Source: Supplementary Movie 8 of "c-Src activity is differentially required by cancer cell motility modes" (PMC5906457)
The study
The authors ask how activity of the tyrosine kinase Src affects the different ways human A375 melanoma cells (BRAF V600E mutant) move: adhered to fibronectin, non-adherent, in collagen, or squeezed in a narrow space. They image live cells expressing normal or mutant Src, or treated with inhibitors.

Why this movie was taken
It is the EGFP-alone control for cells expressing EGFP-tagged Src forms under the same confinement. The cell is held under a slab of PDMS kept about 3 µm above the glass by beads. It expresses EGFP alone (not fused to Src) and FusionRed-F-tractin, which reports F-actin. Spinning disk confocal, a single ventral Z-section. Two panels of the same field, both shown in grey: EGFP left, F-tractin right. The printed clock runs from 0 to 118 min over 60 frames, about 2 min apart. No scale bar is visible in the two frames checked.

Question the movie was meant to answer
How do the shape, F-actin distribution and position of a highly confined control cell change over time?

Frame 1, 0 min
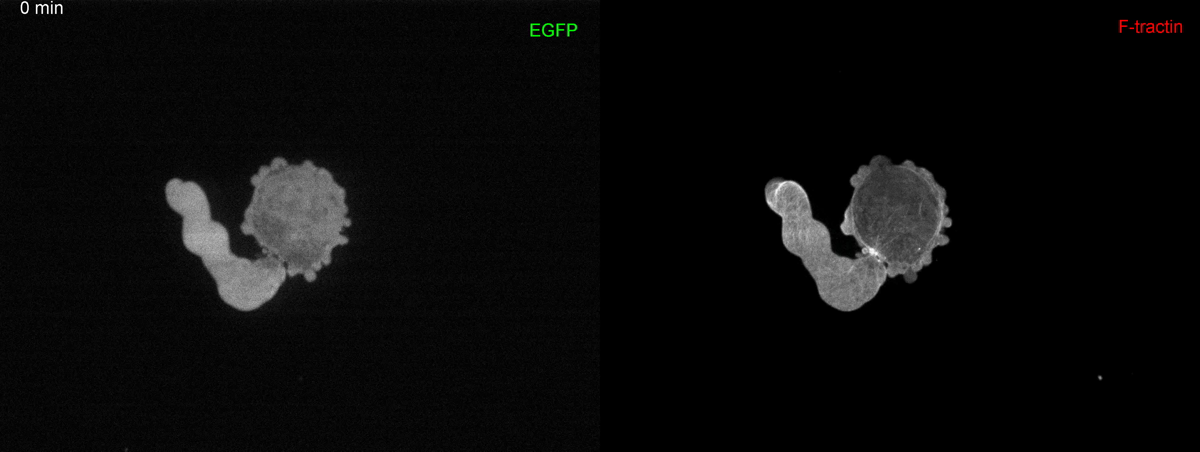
This is most likely a single A375 melanoma cell, flattened to about 3 µm, whose actomyosin cortex is pressurising the cytoplasm. Where the membrane comes away from the cortex, or the cortex breaks, cytoplasm pushes out a bleb; actin then reassembles beneath the membrane and myosin II usually pulls the bleb back. In other work, confined A375 cells often keep one large, stable "leader bleb", in which cortical actin flows rearward toward a contractile neck and can drive movement with little adhesion [PMC4522647, PMC8253594]. EGFP alone fills the cytosol and can enter the nucleus, so it reports cell shape, while F-tractin reports F-actin. As the control for tagged Src, this cell shows the baseline behaviour.

The cell is already strongly polarised. Its rounded body carries small blebs around the rim, and one long, lobed protrusion curves away from a narrow junction rich in F-actin, probably the neck. The body is F-tractin-poor but still filled with EGFP. It probably holds the flattened nucleus, although thin cortex in this ventral section could look the same. At the far tip, EGFP fills a small bulge beyond a bright actin arc, as expected if a new bleb has just pushed past the old cortex. Two touching cells remain possible until the parts are seen moving together, and one frame cannot show flow or migration.

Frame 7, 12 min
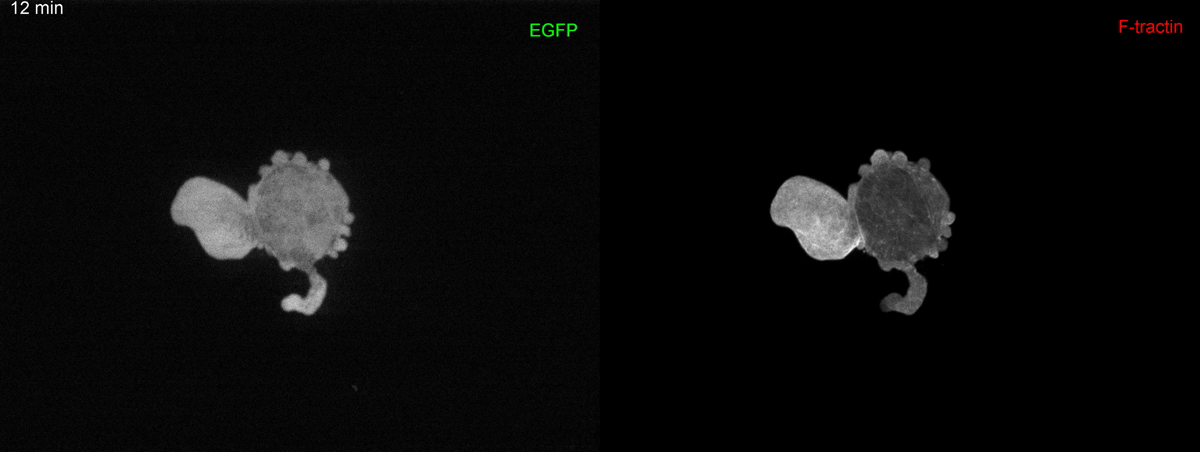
The cell is reshaping its large bleb and starting a second without moving: its body stays essentially in place. The large bleb unbends by 2 min and shortens throughout, turning over twelve minutes from a lobed arm into a compact, broad lobe. Actin had re-formed at its tip by 2-4 min, a bright rim where EGFP earlier ran ahead of F-tractin, so a contracting new cortex probably pulled the end back.

The F-tractin-rich neck has given way to a broader junction with less concentrated actin. Continuous EGFP there favours one cell, but does not prove it.

Between 10 and 12 min, the body ejects a slender, curled bleb from another side, near where small actin-bright spots and a pointed bump appeared at 10 min. EGFP fills it while F-tractin is dim, fading toward the tip, as expected before a cortex assembles. Probably cytoplasm displaced from the shortening lobe, or a local cortical break, fed it. Small blebs keep cycling around the rim.

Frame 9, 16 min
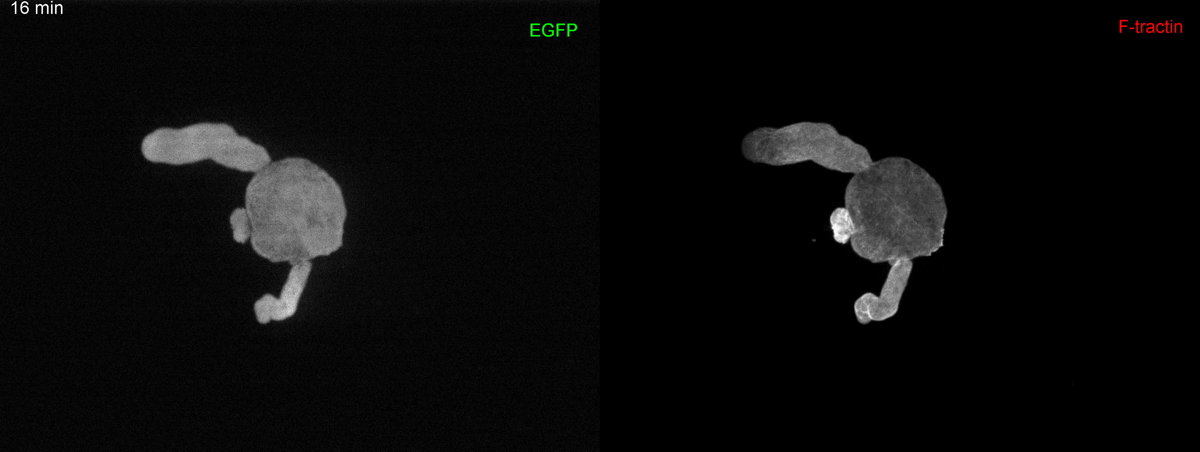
The cell switches its dominant bleb: the old lobe collapses while a new one inflates from another part of the same body. At 14 min the lobe is smaller, and a slender bleb with a dim F-tractin tip has emerged on a neighbouring side. By 16 min only a small stub remains of the lobe, while the newcomer is a long, thick arm. The cell's total projected area changes by less than 1% during this exchange, as expected if one shared cytoplasm, held at a fixed height, moves between outlets. Two touching cells are therefore unlikely.

The stub is the most F-tractin-rich structure, without matching EGFP brightening, so actin is truly concentrated there, probably as a shrinking, contractile cortex. The new arm's EGFP-filled tip remains actin-poor, so its cortex is still assembling.

The curled bleb gives way at 14 min to three short ones, two actin-bright and probably retracting and one dim and probably new, then to a long, bent bleb with actin arcs near its end, suggesting stepwise growth. Small rim blebs have almost vanished, perhaps because the large blebs relieve pressure. The body stays put, so competing blebs are not yet producing migration.

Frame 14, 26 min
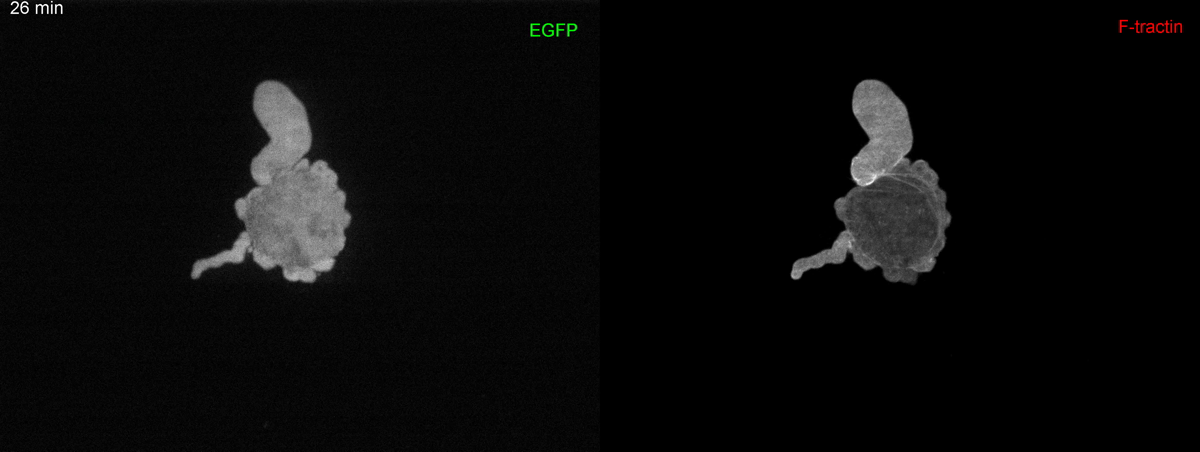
The cell now keeps one bleb while recycling the others. The large arm persists for the whole interval on the same side of the body, swinging and bending as it extends from an actin-poor tip at 18 min, then a slender end by 20 min that thickens. Such swinging suggests weak adhesion to the confining surfaces. By 24-26 min its swollen base shrinks while the outer part fattens, so cytoplasm has probably been squeezed outward. F-tractin concentrates at the narrowing base, consistent with a contractile neck and a more leader-like bleb, though flow is not resolved.

The old stub is gone by 18 min. The bent bleb contracts into an F-tractin-rich knob, leaving only small remnants at 22 min. Another slender bleb appears at 24 min, its tip F-tractin-dim, then kinks and gains tip actin by 26 min.

Rim blebs return at 20-22 min, subside, then crowd the margin at 26 min, dim outside an actin line that is probably the old cortex. Their coexistence with both larger blebs weakens my simple pressure-relief idea. The body barely shifts.

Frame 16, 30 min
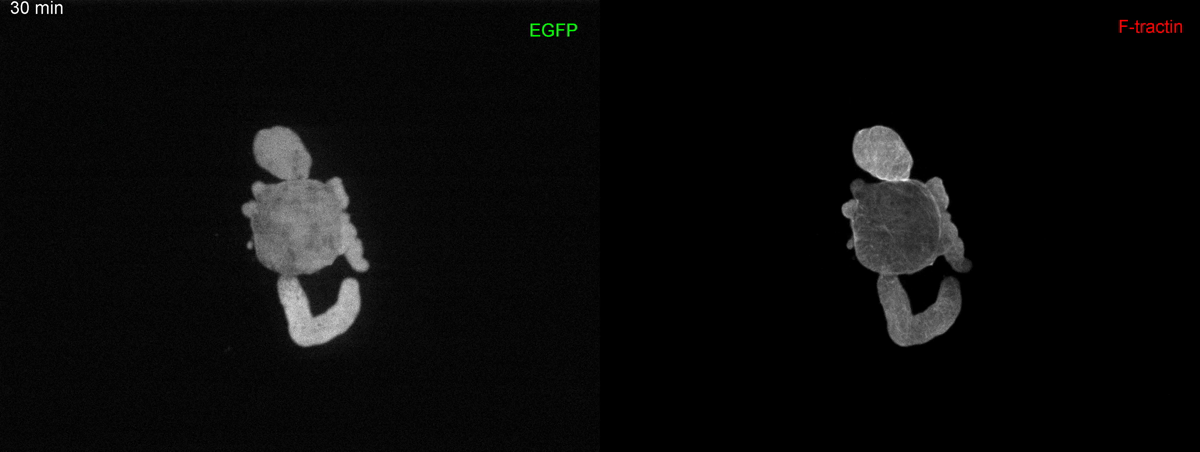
The cell repeats its bleb exchange: the arm I called leader-like at 26 min is now contracting, so its narrow, actin-rich neck did not stabilise it. It shortens to an oval lobe by 28 min and a smaller one by 30 min, where its F-tractin is the strongest in the cell and a bright band marks the neck. A dense, contractile cortex is probably driving its contents back into the body. Dark spots in its EGFP near the neck may be organelles.

The slender bleb shrinks to an actin-bright remnant by 28 min, while a thick, hooked bleb erupts close by and grows into a long, bent arm by 30 min. Its F-tractin-dim tip gains actin as the cortex assembles. EGFP is brighter there than in the body, consistent with organelle-poor cytosol. Its base shifts along the margin, perhaps by cortical flow.

Most rim blebs subside by 28 min, but a chain with an actin-dim tip then sprouts on another flank. With blebs on opposing sides, the body still barely moves.

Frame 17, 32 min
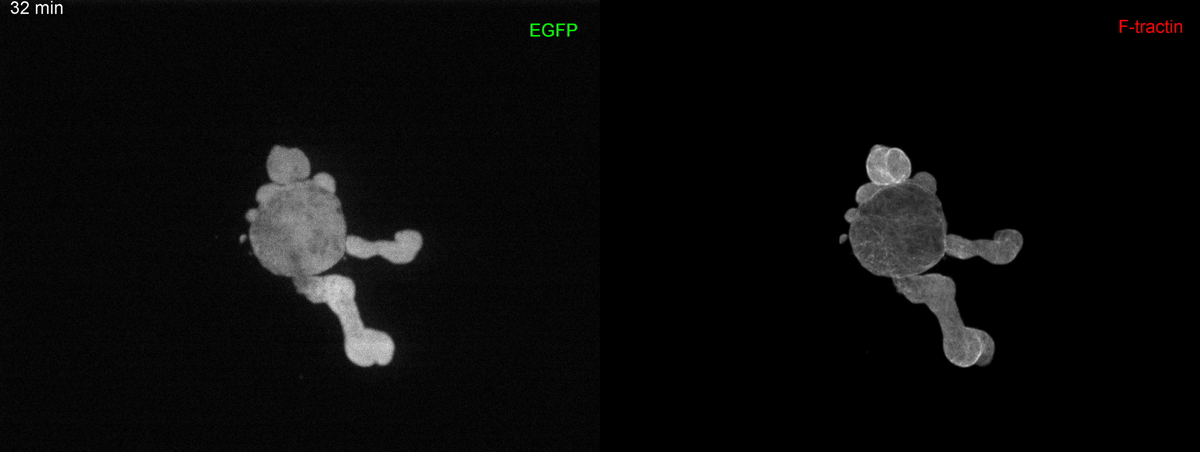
The cell keeps moving cytoplasm out of its old arm and into two younger ones. The old arm contracts to a small, knobbly lobe that still carries the cell's strongest F-tractin. Sharp actin arcs now cross its interior, probably the cortex folding as it shrinks, or an older cortex left inside a secondary bleb.

The hooked bleb opens out and swings away from the body. Its middle narrows while its end swells, and an F-tractin-dim cap filled with EGFP sits beyond a bright actin arc. This is direct support for stepwise growth: the tip's cortex was breached or shed its membrane, and a new bleb formed on the old one. The flank chain elongates into a slender, kinked arm, with F-tractin already along its edge.

On the side where the earlier slender bleb retracted, a small fragment carrying both EGFP and F-tractin now lies free beside the body. At 30 min it still hugged the rim, so a retracting bleb probably pinched off a piece of cytoplasm with its cortex.

The body changes from squarish to nearly round, as expected if cortical tension is evening out its outline, and fine actin filaments are visible across it. It stays in place, so these free-swinging arms still find no effective traction.

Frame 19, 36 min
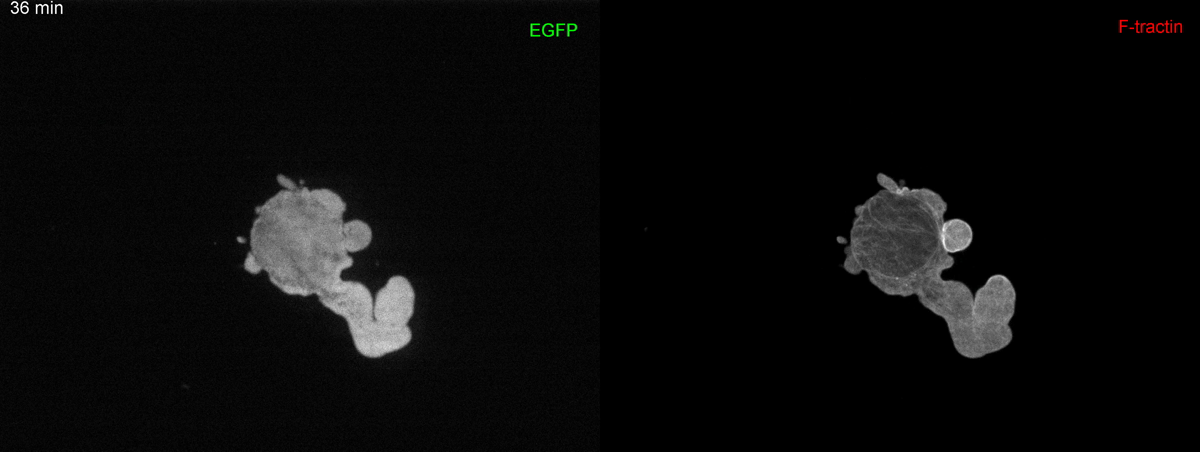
The cell is consolidating its outflow into one dominant arm while the competitors contract. The oldest lobe collapses to an actin-bright remnant by 34 min, leaving only a thin sliver and small bright spots. The flank arm rounds into a lobe on a narrow stalk, then shrinks to a small sphere by 36 min. That sphere now has the cell's strongest F-tractin rim and a bright band at its neck, repeating the pattern of actin enrichment as a bleb retracts.

The surviving arm thickens, and its tip sprouts a small bump by 34 min; by 36 min a large lobe folds back beside the shaft, its end already rimmed with F-tractin. Its base widens from a tight neck into a broad junction, and mottled, EGFP-poor texture extends into it, so organelle-containing cytoplasm is probably entering. This argues against a constricted leader-bleb neck for now.

Low, broad blebs also lift beyond the body's inner actin line, probably old cortex. The body shifts only slightly toward the arm, too little to call migration.

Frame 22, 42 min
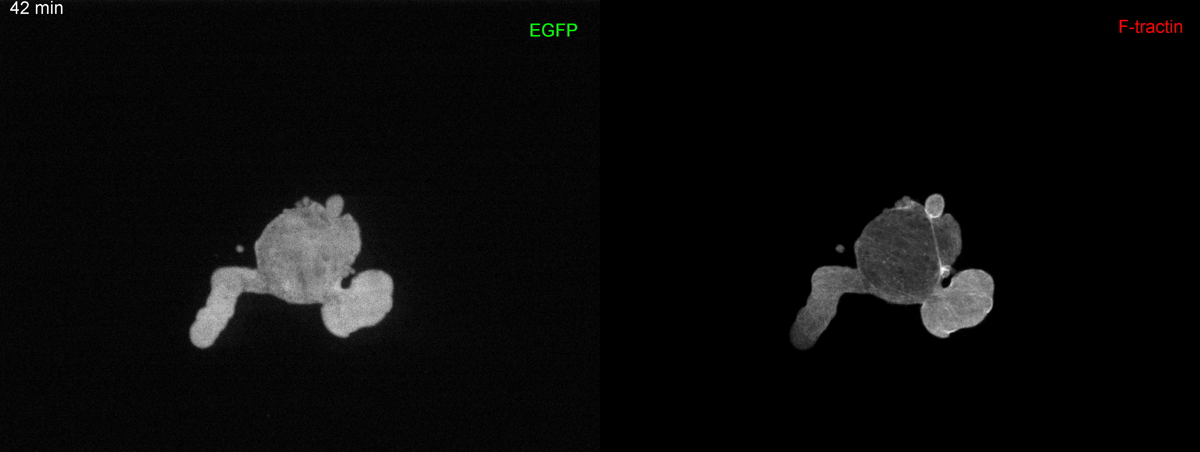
The cell loses its single dominant arm and switches outflow to the opposite flank. From 36 to 40 min the arm's shaft shortens and its folded lobe fuses into one broad mass drawn against the body; by 42 min this mass is smaller, with a stronger F-tractin rim and an internal actin line. The consolidation I described at 36 min was therefore temporary.

As the arm shortens, small blebs crowd the margin, then a long, bent arm erupts between 40 and 42 min and most of them disappear. Cytoplasm returning from the old arm probably raised pressure until one weak cortical site gave way, which partly revives the pressure-relief idea. The new arm's F-tractin fades toward its EGFP-filled tip, where cortex is still assembling.

The small sphere retracts to an actin-bright spot. Nearby, a broad, F-tractin-dim bleb lifts beyond a taut, straight actin line, strong support for old cortex left behind by detached membrane. The body rounds and shifts by about a sixth of its width. Two loose specks beside it shift the same way by more than half as much, so most of this is probably drift of the field or medium rather than migration.

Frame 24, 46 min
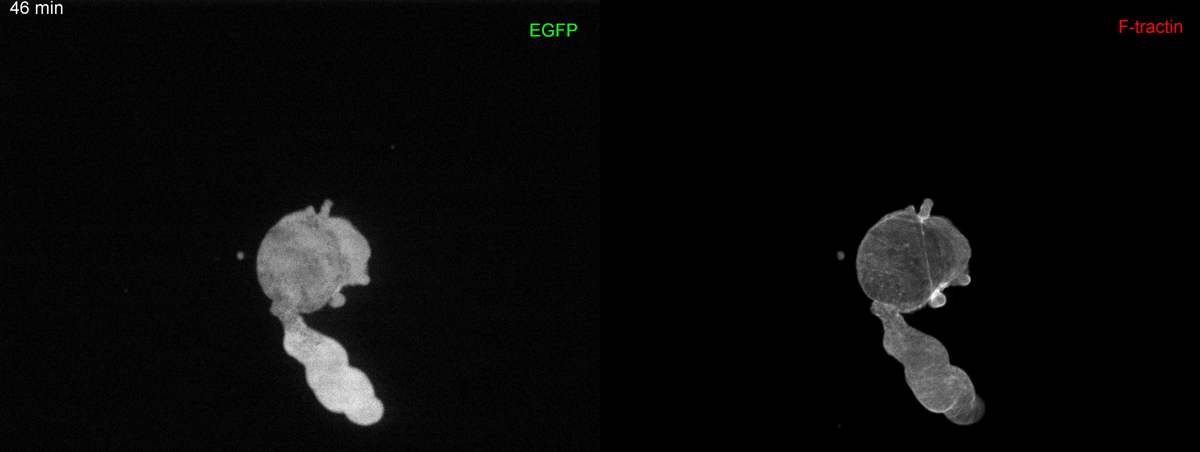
The cell now routes its outflow into the newest arm while the old lobe empties, completing the switch begun at 42 min. The lobe shrinks by 44 min to a compact knob with a bright F-tractin rim, then to a small remnant at 46 min, consistent with contraction returning its contents to the body.

The arm lengthens and thickens in steps: a new actin-dim lobe buds sideways by 44 min, and by 46 min the arm is a chain of swellings with a dim tip beyond an actin arc. Its outer part is richest in EGFP, while EGFP-poor mottling at the narrow base suggests organelles entering. The base slides along the margin while the straight actin line keeps its orientation, so cortical flow or a shifting breach is likelier than whole-body rotation.

The flank bleb broadens, but the round, EGFP-poorer body, perhaps largely nucleus, now extends past that line. This weakens my old-cortex reading; the line may be an actin cable above or below it. The body stays put.

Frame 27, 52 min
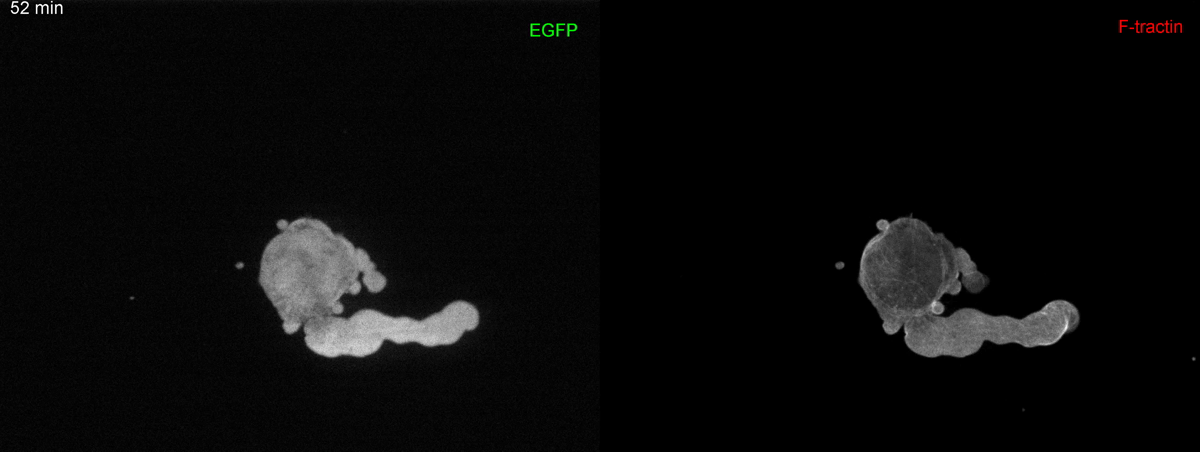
The cell keeps its outflow in the same arm and extends it from the far end, without yet showing that it is a stable leader bleb. The arm swings across the flank, passing through a hook at 50 min before straightening by 52 min. Each time, an F-tractin-dim, EGFP-filled cap sits beyond a bright actin arc at the tip, so new blebs probably keep breaching the end, with off-axis budding bending the arm. Its shaft stays free of strong actin enrichment, unlike the earlier retracting lobes.

The base broadens beside a tight junction, where an EGFP-poor patch persists; organelles may be held up there while cytosol passes.

The broad flank bleb becomes angular, then shrinks as its margin breaks into small blebs, including a chain with an actin-dim tip. The straight actin line fades by 52 min, so that cable probably disassembled, relaxed or left the focal plane. A slender rim bleb appears at 50 min and shrinks to an actin-bright bead. The body's slight displacement matches that of nearby debris, indicating field drift rather than migration.

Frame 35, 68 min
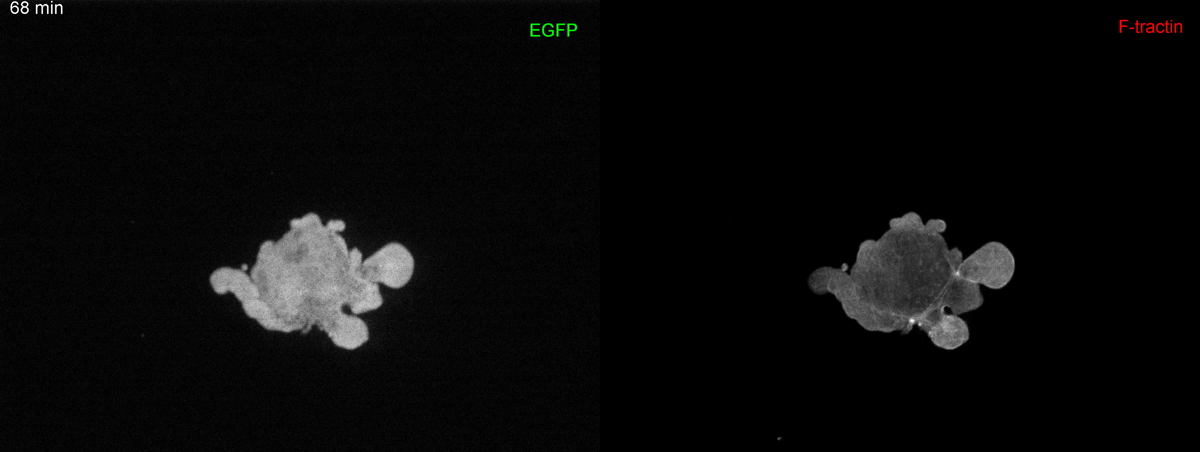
The cell abandons its long arm after about 20 minutes and splits its outflow among several blebs, so low shaft actin did not mark a stable leader bleb. The tip bends through one more actin-arced bud at 54 min, then the arm shortens and thickens into an oval lobe by 62 min and a small, F-tractin-richer lobe by 68 min, with bright actin spots beside its neck. Its cortex probably strengthened gradually while contents flowed back.

As the arm empties, short-lived blebs erupt around the body. The flank chain extends, rounds into an actin-rimmed sphere and shrinks; two kinked blebs peak near 62 min and retract. A thick bleb at 66 min is already rounding onto an actin-rich neck by 68 min, when a long bleb with an F-tractin-dim tip emerges on the opposite side.

The cleft between body and arm narrows at 54-56 min and is closed off by 58 min into a small pocket lacking both markers, so this is probably trapped medium rather than a vacuole. Within the body, a few EGFP-poor patches stand out by 64-66 min, possibly nucleoli. The body still shows no migration.

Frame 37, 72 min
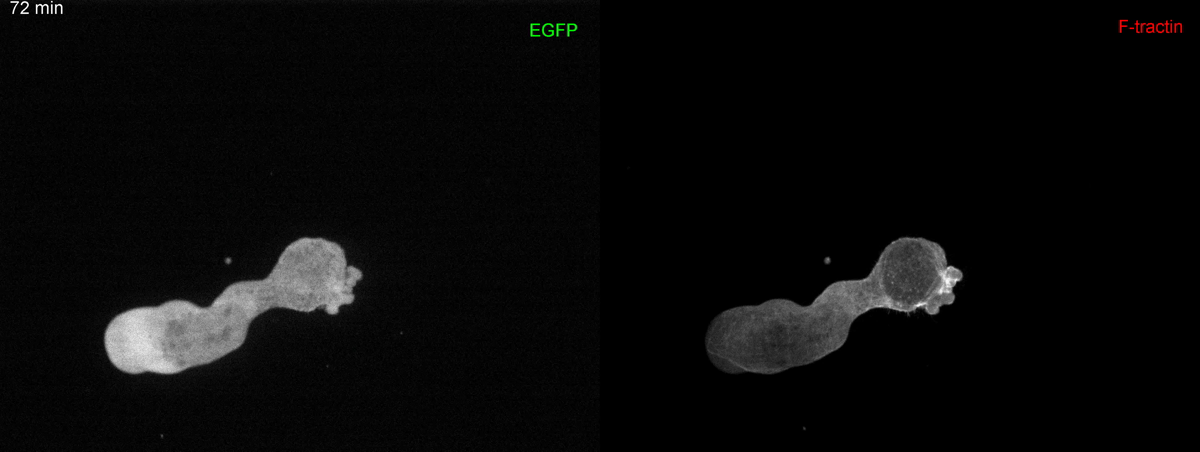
The cell now commits nearly all its outflow to one side and becomes front-rear polarised, the clearest leader-bleb-like organisation so far. The actin-dim bleb seen at 68 min extends into a segmented arm by 70 min, then swells by 72 min into a lobe about 1.8 times the area of the remaining body. F-tractin arcs cross the arm and its tip stays actin-poor, supporting repeated breaching at the end.

The tip's EGFP-bright zone is probably organelle-poor cytosol. Behind it, an EGFP-poorer domain with several darker patches now fills the rear of the lobe, and patches like these lay in the body just before. The nucleus, with EGFP-poor nucleoli, has therefore probably squeezed through the wide neck within about two minutes, although packed organelles could look similar. In earlier work, leader blebs of confined A375 cells generally excluded the nucleus [PMC4522647], so this would be unusual.

On the opposite flank, the blebs shrink into a small cluster that carries the cell's strongest F-tractin, probably a contracting rear cortex driving contents forward. The body shrinks sharply around a round, actin-poor disc, now much smaller than before, so low F-tractin there need not mark the nucleus. The body's remnant hardly moves; migration and a lasting leader bleb remain unproven.

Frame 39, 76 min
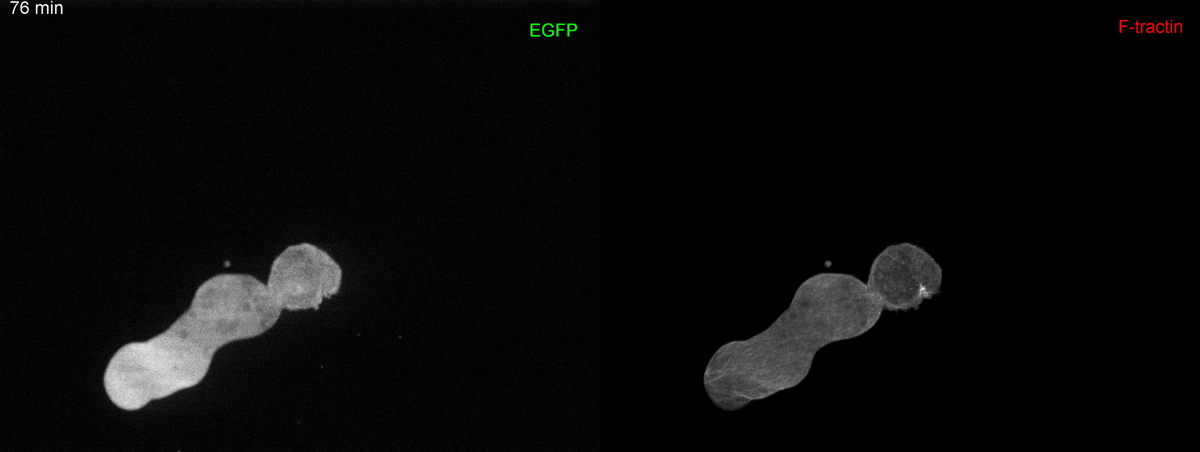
The cell sharpens its polarity into a leader-bleb-like form: the wide junction of 72 min closes to a tight neck by 74 min, leaving a compact body behind a lobe nearly three times its area. F-tractin gathers at the lobe's base beside the neck at 74 min, as expected if cortical actin flows rearward and piles up there, but it is weaker by 76 min and two-minute sampling does not show the flow itself.

The lobe keeps growing by breaching its end. A bleb buds off sideways at 74 min, then broadens by 76 min, so cytoplasm has probably passed forward. Fine F-tractin strands now run along the lobe, while part of the tip remains dim. The EGFP-poorer domain with its dark patches sits in the lobe's rear half, ahead of the closed neck. If it is the nucleus, the neck has shut behind it and the bulky contents are held in the lobe.

The rear blebs collapse to an actin-bright spot, consistent with contraction there. The body, still F-tractin-poor in its centre, shifts only slightly toward the lobe, perhaps a first pull, but not yet convincing migration.

